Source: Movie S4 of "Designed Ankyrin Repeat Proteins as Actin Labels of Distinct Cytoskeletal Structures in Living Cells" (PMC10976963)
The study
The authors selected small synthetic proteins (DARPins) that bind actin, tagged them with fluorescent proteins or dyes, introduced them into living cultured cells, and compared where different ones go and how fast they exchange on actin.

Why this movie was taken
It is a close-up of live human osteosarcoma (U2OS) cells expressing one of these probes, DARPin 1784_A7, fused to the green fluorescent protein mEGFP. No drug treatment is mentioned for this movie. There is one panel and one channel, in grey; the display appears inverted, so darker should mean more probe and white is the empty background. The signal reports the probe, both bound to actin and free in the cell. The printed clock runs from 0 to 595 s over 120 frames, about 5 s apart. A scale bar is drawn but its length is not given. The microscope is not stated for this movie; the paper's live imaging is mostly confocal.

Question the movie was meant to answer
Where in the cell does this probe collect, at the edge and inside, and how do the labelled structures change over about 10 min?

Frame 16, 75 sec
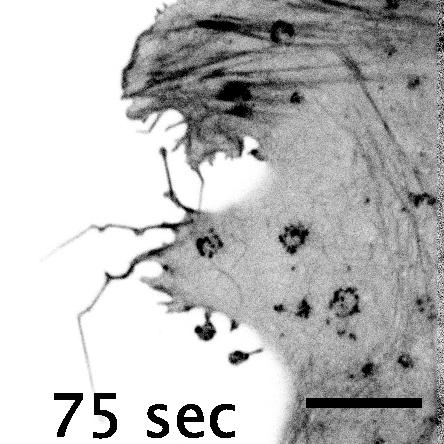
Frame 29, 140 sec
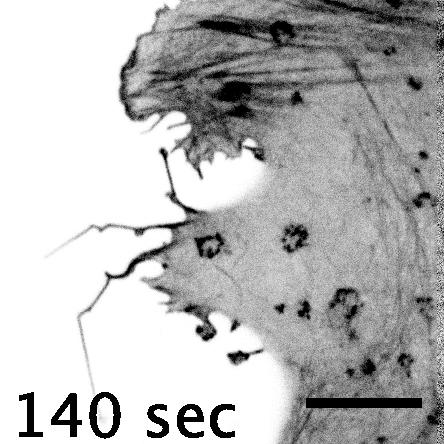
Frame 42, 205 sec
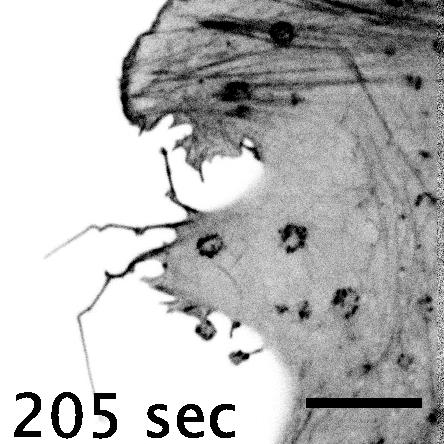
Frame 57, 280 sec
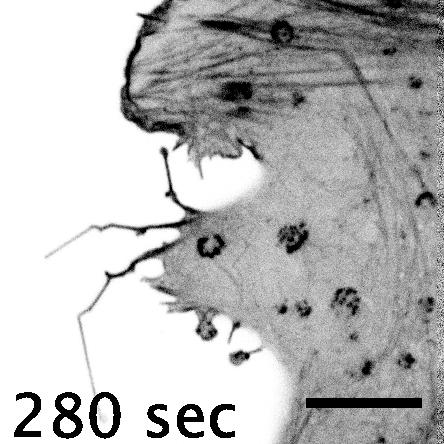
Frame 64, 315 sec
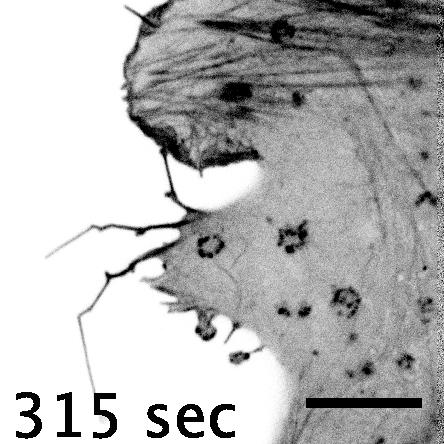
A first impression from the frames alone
Dense edge actin repeatedly passes between lobe and tongue and reverses direction. Seen: the probe-rich rim moves from shoulder to corner (10-140 s), from corner back up the front (220-270 s), onto the tongue (about 285-315 s), from corner toward tongue (470-535 s) and up the tongue's outer flank toward the corner (545-560 s). It travels farther than the margin advances. Known: lateral protrusion waves and excitable actin waves occur in other cells. Inference: the margin may be an excitable medium with no fixed pacemaker, able to carry activity both ways through a corner and a concave junction. The pale interval near 520-525 s also allows independent local bursts. Folding could add to rim density.

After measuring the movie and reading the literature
Actin-rich edge travels once, then patches flare
In one crawling human cell the actin-rich rim moved once down the front at about 4 micrometres a minute, but neither of the two claimed hand-overs to a neighbouring flap held up, and the one measurable reversal came with a sideways-sweeping spike.

The movie shows one live U2OS cell whose broad lobe, lower corner and tongue carry a rim dense in an actin probe. The first reader saw that density pass from lobe to tongue and back, and suggested an excitable margin. What cannot be tested comes first: there is no membrane marker, Arp2/3 or Rac reporter or inhibitor, and no second cell at this frame rate, so mechanism is open.

Of five claimed passages, one is clean. In the first 150 s the rim turns on progressively down the front at 4.1 µm/min, rank correlation 0.98, insensitive to threshold and bin size; 1% of direction-symmetrised surrogates did as well. Evidence against should be weighed: edge-velocity peaks order only weakly (0.53), absolute-threshold onsets are not monotonic, and an earlier whole-contour correlation found no lag growing with distance, though it failed at the notch. I put a lateral wave here at about 70%. The rim then spreads more slowly along the corner's underside.

An opposite movement follows at 220-270 s. It is real, but a discrete spike sweeps the same stretch. The spike is slower than the rim's half-rise front, so it may not be the whole cause; folding may add density. Lateral filopodia are known.

The hand-over between corner and tongue fails in both tries. Around 300 s the tongue lights first at its far side (287 s) and last beside the corner (313 s), though that order leans on one bin and velocity does not show it. The tongue had also flared alone at 150-185 s. At 460-535 s most of the corner lights together and fades; the junction brightens slightly later, but the tongue tip stays pale until 530 s and then jumps by 535 s, lighting most of its edge within one frame interval. The final climb up the flank is a short, weakly ordered extension of that flash.

So this margin shows one lateral passage and several mostly local flare-ups. Local bursts are also expected of an excitable edge, so excitability is not excluded; conduction both ways through corner and junction is not shown. Drift and bleaching do not explain the events.

None of four other movies opened shows it. Only S2 could partly test it, and it shows no consistent travel at 30 s sampling; its rim brightness follows DIC edge texture, keeping ruffling in play. The passages, legends and Figures 4 and 7 that I read report no edge waves; the remaining figures were not opened. Lateral edge waves are already described, known here from titles only. This is a single-cell example of a known behaviour.

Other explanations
1) One excitable margin carrying activity both ways through corner and concave junction (first reader): about 10%. For: leg 2 runs opposite to leg 1; corner band reaches the junction at 262 s and the tongue follows within about 50 s; the junction bin lags the corner in leg 4 (493 against 465 s). Against: 0 of 2 hand-overs in the right order; one flare without an incoming band; tip pale for about 55 s before 535 s; speeds 2.8 to 13.6 µm/min. Excitability in general (local bursts) is not excluded.
2) Ruffling/folding alters thickness and rim density: about 50% that it contributes to legs 2-4. For: curled dark sheet and spikes on the tongue at about 435-490 s, folded dark band at 235-265 s; in S2 rim brightness correlates with DIC edge texture, r=0.67, which shared edge position could inflate. Against, for leg 1: rim looks flat and narrow. Not testable without a membrane marker.
3) Spike drift explains all of leg 2: about 40%. For: tracked spike covers the same stretch. Against: spike 6.6 µm/min, rim half-rise 13.6 µm/min; rim stays dense after the spike passes.
4) Drift, focus or bleaching: under 3%.
5) Chance order of independent bursts in leg 1: about 15-20%. 1% of surrogates did as well, but the minimum-slope filter (0.8 s/px) was chosen after seeing the data, bins are autocorrelated, and the velocity order is weak.

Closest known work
Nearest opened: PMC2910478 (passages): lateral filopodia move along the lamellipodium; same kind of event as the leg 2 spike; does not address the leg 1 rim band in what I read. 
PMC7296148 (passages): quantifies lateral drift of actin bundles with retrograde flow; same as the spike.
PMC7380942 (passages): Rho/Rac oscillations, an excitable regime and propagating waves from front to rear; different geometry and no rim actin kymograph in what I read.
Not opened: Döbereiner 2006, lateral membrane waves as a universal pattern of motile cells, and Barnhart 2017, adhesion-dependent waves in crawling cells; seen only as titles in the reference lists of PMC5923236 and PMC7296148 (passages). By title they are closest to leg 1. PMC8479871 (abstract only): curvature pins and guides excitable membrane waves; nearest to the corner idea.
Left as new: only that one such passage is visible in this one U2OS cell with this probe.

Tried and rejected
Polar kymograph with lagged cross-correlation: lags near zero or scattered, no growth with distance, which goes against a general wave; ray angles also jumped across the notch and another cell's process. Replaced by row- and column-wise kymographs. Absolute-threshold onsets were non-monotonic and confounded by inner fibres, so half-rise times were used. Simple permutation p values ignore autocorrelation and are not relied on. First S2 segmentation failed, redone with a gap at the inset box. Surrogate code failed once, rerun.

